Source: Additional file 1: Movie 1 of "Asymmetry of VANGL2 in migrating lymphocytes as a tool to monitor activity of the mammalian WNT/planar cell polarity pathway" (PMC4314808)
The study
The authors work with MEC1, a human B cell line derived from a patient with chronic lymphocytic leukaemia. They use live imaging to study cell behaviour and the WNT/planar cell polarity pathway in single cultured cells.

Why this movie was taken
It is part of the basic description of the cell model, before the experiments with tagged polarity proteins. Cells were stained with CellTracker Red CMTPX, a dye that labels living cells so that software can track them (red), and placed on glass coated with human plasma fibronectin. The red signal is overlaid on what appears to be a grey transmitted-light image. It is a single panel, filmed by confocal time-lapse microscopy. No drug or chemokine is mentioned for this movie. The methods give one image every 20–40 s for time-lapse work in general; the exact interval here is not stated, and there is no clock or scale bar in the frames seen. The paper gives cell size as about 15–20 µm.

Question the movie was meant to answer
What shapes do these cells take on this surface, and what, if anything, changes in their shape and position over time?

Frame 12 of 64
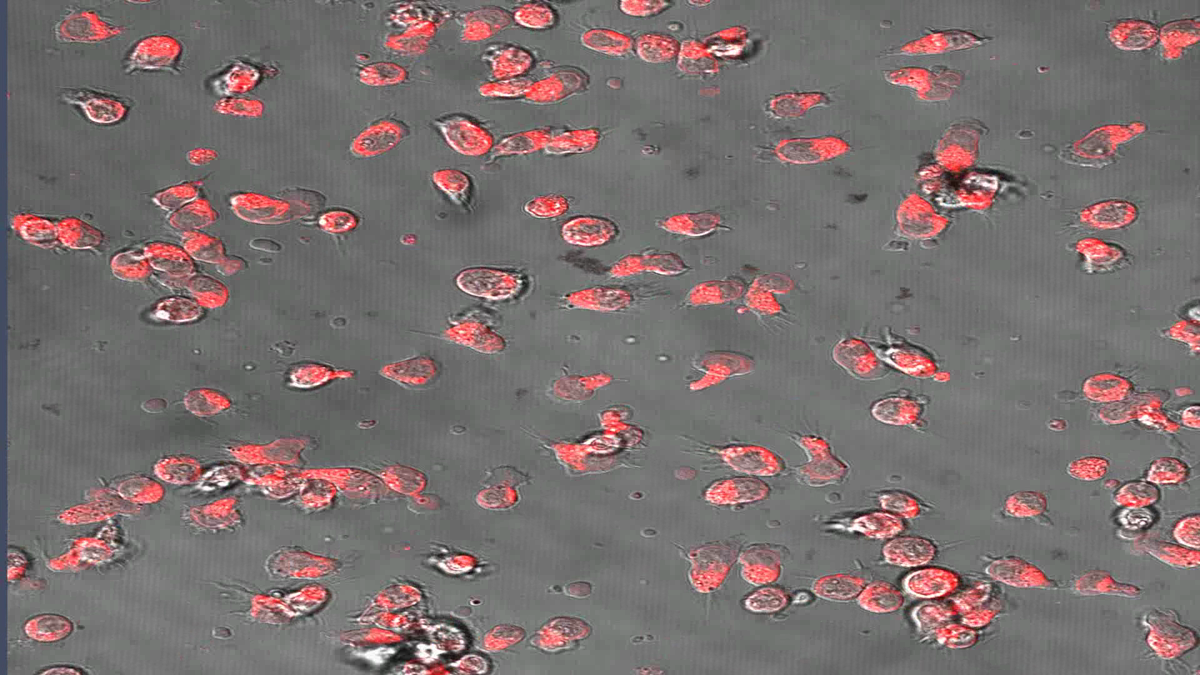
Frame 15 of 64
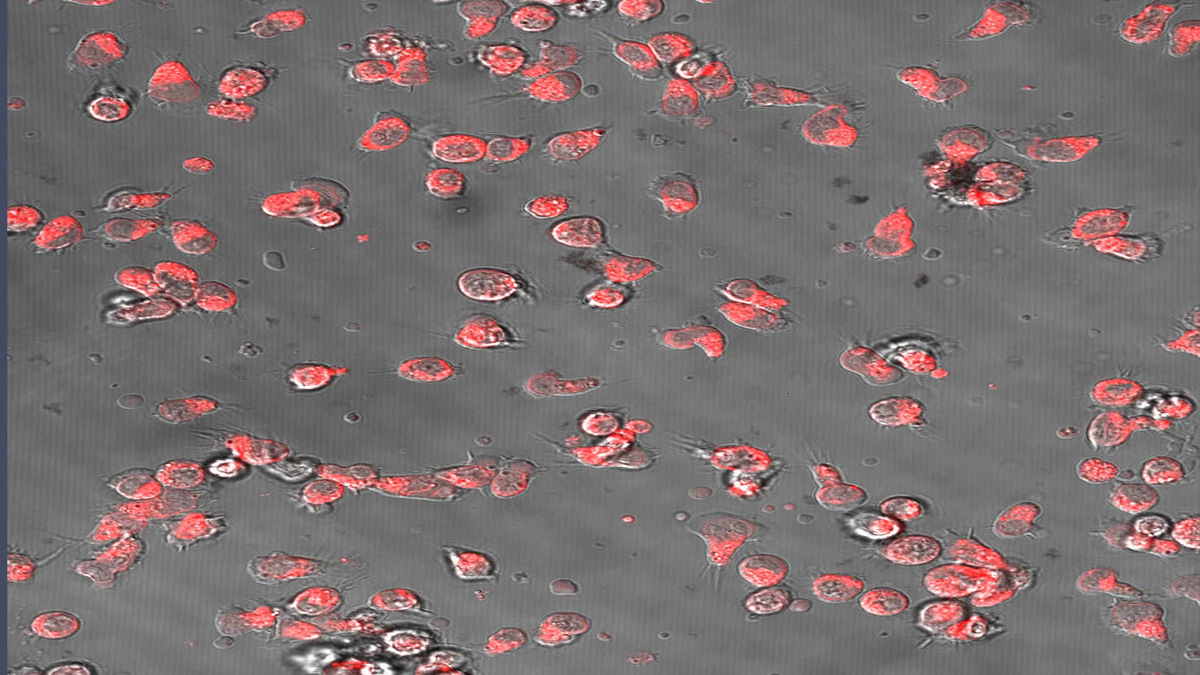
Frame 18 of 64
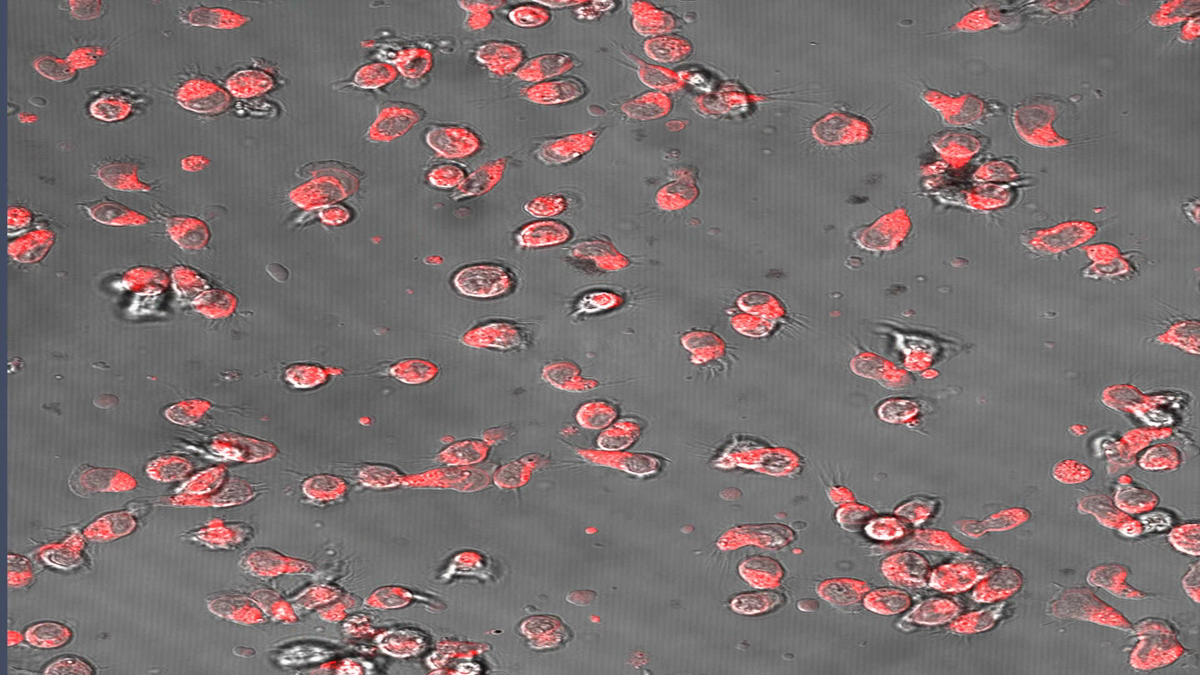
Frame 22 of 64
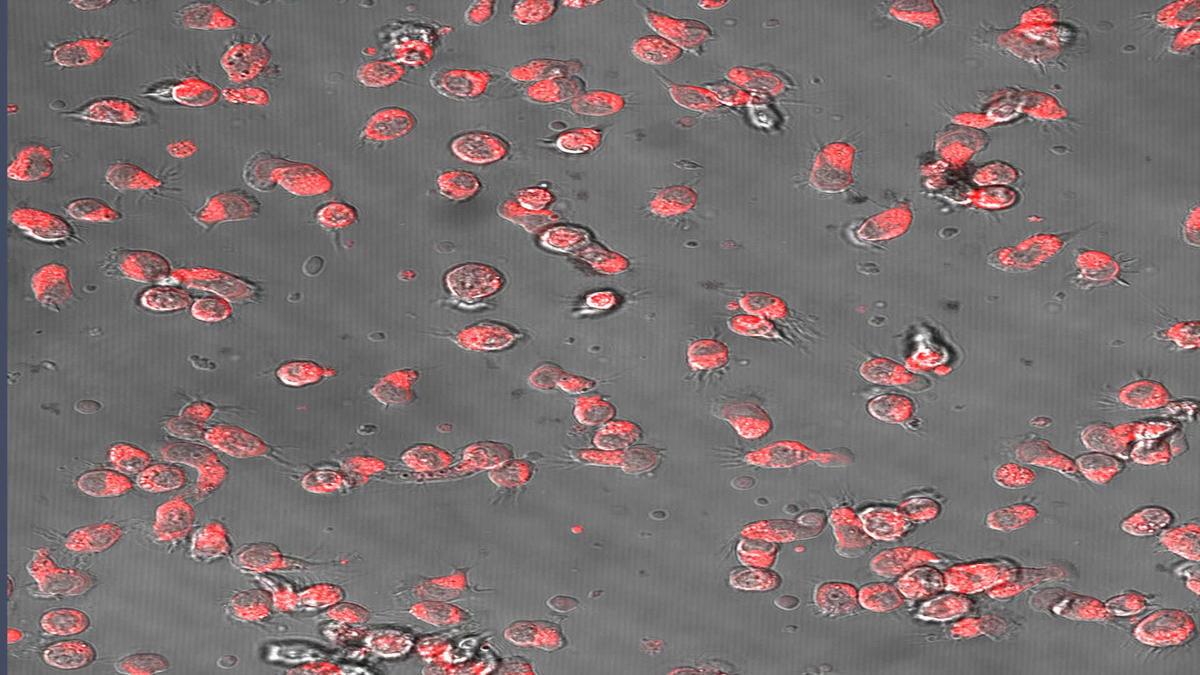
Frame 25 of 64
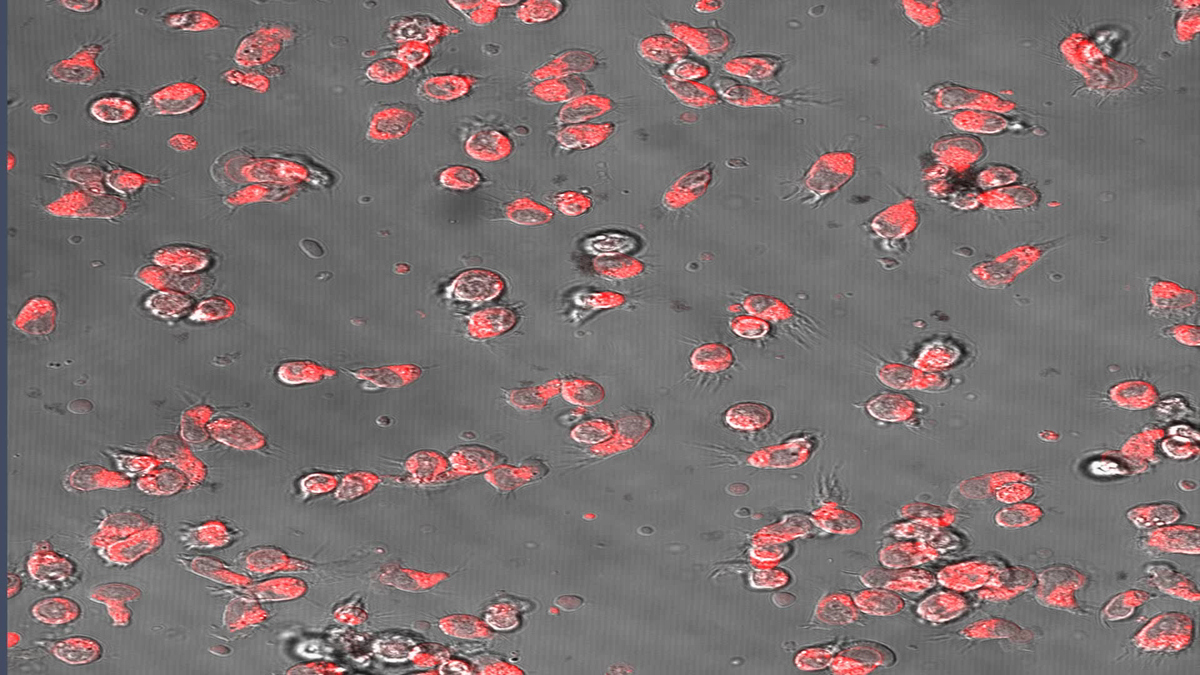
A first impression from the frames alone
A cell that keeps one knobbed shape in place for about 25 frames becomes restlessly protrusive, starting at the old knob end. Seen: from about frames 10 to 35 this cell keeps nearly the same position, axis and knob. By frame 37 a ruffled, hairy edge stands at or beside the knob end. The cell then elongates (41), throws out a thin hook (44), rounds up (45), fringes (46-47), pushes lobes and a stalk downward (49-55) and grows hairs on top (58-60), with little net travel. The notes followed the knobbed cell and the later lobe-making cell separately; position suggests they are one cell. Inference: this looks like a switch from a locked, uropod-like state to unstable polarity. A long-lived rear may become a site of new actin growth when its contractile or adhesive hold fails. The other cells were not all doing this at once, so the trigger looks cell-intrinsic or local.

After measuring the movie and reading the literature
A parked leukaemia cell wakes beside its tail
One leukaemia B cell sat almost still with a stubby tail for over 20 frames, then abruptly put out a ruffled edge on its tail-side flank and lost the tail, but this new front was itself withdrawn within about ten frames.

What cannot be tested comes first. This is one cell with no marker for actin, myosin or ERM proteins, so why it restarted, and whether its tail mattered, stays open. Of two knobbed, parked cells followed, one restarted on the tail side; the other, in the cytochalasin movie before drug, pushed lobes opposite its knob in three of three episodes and kept the knob.

The sighting itself holds. One MEC1 cell left of centre is followed without a break in frames 11-64. It keeps its place and a dye-filled knob for more than 20 frames, then changes at frame 36: shape change per frame rises from 0.11 to 0.29 and thin edge from about 370 to 1,210 px. Drift does not explain this. The other tracked cells show a mild rise at 32-33 and 37-41, but not at 34-36.

Four corrections matter. The stillness is the unusual part: later activity equals the population median. The first thin edge, at 34-35, is on the flank next to the knob while a stub remains; only at 36 does it cover that end. Flattening beforehand is gradual. The 'hook' at 44 and stalk at 55 are the remains of lobes being withdrawn, as also seen in one VANGL2-marked cell, which changes front and keeps its rear.

Is the knob a rear? Probably: the dye-rich end trails in 83% of 224 fast-moving observations and leads in 9%, and Figure 3 places VANGL2 and CD44 in such knobs. At frame 36 protrusion and dye-rich end nearly coincide; at 41-42 they are about 150 degrees apart. By 44-46, however, the dye-rich end is back at its original direction and the next lamella forms elsewhere. The swap was transient.

Other triggers remain. The knob is the stub of a bright strand that parted from the neighbour at 11-12; this could be a tether or a division bridge, though no division was seen. The neighbour came closest at 31-33, but nearly equal approaches at 25-26 and 30 did nothing.

All four figures, both other movies and the passages read show no description of this restart. The nearest opened paper, PMC8595366, shows reversal of slow, weakly polarised neutrophils when their rear is stimulated. What is left as new is one unstimulated B-cell example, whose site may be chance: a given quarter of the outline has about a one-in-four chance.

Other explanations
1. The tail side is a preferred restart site because rear hold fails (the first reader's inference; 0.1). For: onset on the tail-side flank and loss of the knob in 1 cell. Against: 0 of 3 lobe episodes in the movie 3 knobbed cell; VANGL2 rear kept in 1 of 1 cell changing front; dye-rich end returns by 44.
2. Neighbour contact triggers it (0.15). For: the same mobile neighbour (tracked 10-47) is closest at 31-33 (body gap 17 px), just before frame 34, on the knob side. Against: 19-21 px at 25-26 and 20 px at 30 gave no switch; the first ruffle is on the top flank.
3. Late recovery after separating from a sister or adherent cell (0.15). For: a bright strand joins the two cells at 5-11 and the knob is the stub left at 11-12; the parked cell is refractile, then spreads. Against: no mitotic rounding or furrow in frames 1-5 and the partner was motile at once. Bright-pixel fraction rises again to 0.05 at frame 58 without a new pause.
4. Field-wide disturbance (0.04). For: population shape change rises mildly at 32-33 and 37-41. Against: not raised at 34-36; the shadow at 33 is far away.
5. Cell swap, drift or a dying cell (0.01). Against: continuous tracking, small shifts and full later activity.

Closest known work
Nearest opened: PMC8595366. HL60 neutrophils in channels; optogenetic stimulation of the rear reverses weakly polarised, slow cells; myosin II makes strong rears refractory. Same: protrusion at a former rear in a slow cell. Differs: neutrophils, imposed stimulus, channels. Left as new: one unstimulated B-leukaemia cell on an open surface doing so transiently, on the flank.
PMC7265309 (opened): dendritic cells retract competing protrusions through microtubule loss and RhoA/Lfc. Same: surplus fronts withdrawn. Differs: cell type, geometry; no mechanism tested here.
PMC9763939 (opened): confined MEC-1 with pronounced uropods; CK1 or ROCK inhibition disturbs polarity. Same line and tail; passages read do not describe an untreated parked cell restarting.
PMC7010256 (opened): primary CLL cells, polarised ones faster than round ones; no single-cell restart in passages read.
Abstracts only: PMC2808253 (uropod stability needs microtubules, T cells), PMC7153896 (depolarise then repolarise at lane ends), PMC2928276 (Rac or TCR gives several lamellipodia, no uropod).

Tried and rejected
Not obtained: protrusion direction for the population. A check returned nothing (probably timed out), so whether front-switching is commoner in this cell than in others is unmeasured; the direction of restart in the (711,370) cell was not measured either.
Rejected: cell replacement and drift. Strict pole-to-pole oscillation: directions run roughly 60, -130, -30, 105, -130 degrees, with no regular period. Lasting front-back reversal: dye-rich end returns to about 0 degrees by frame 44.
Undecided: division before frame 10, looked for in frames 1-12.
Limits: the population tracker breaks at contacts and includes repeated measures, so percentiles are approximate.

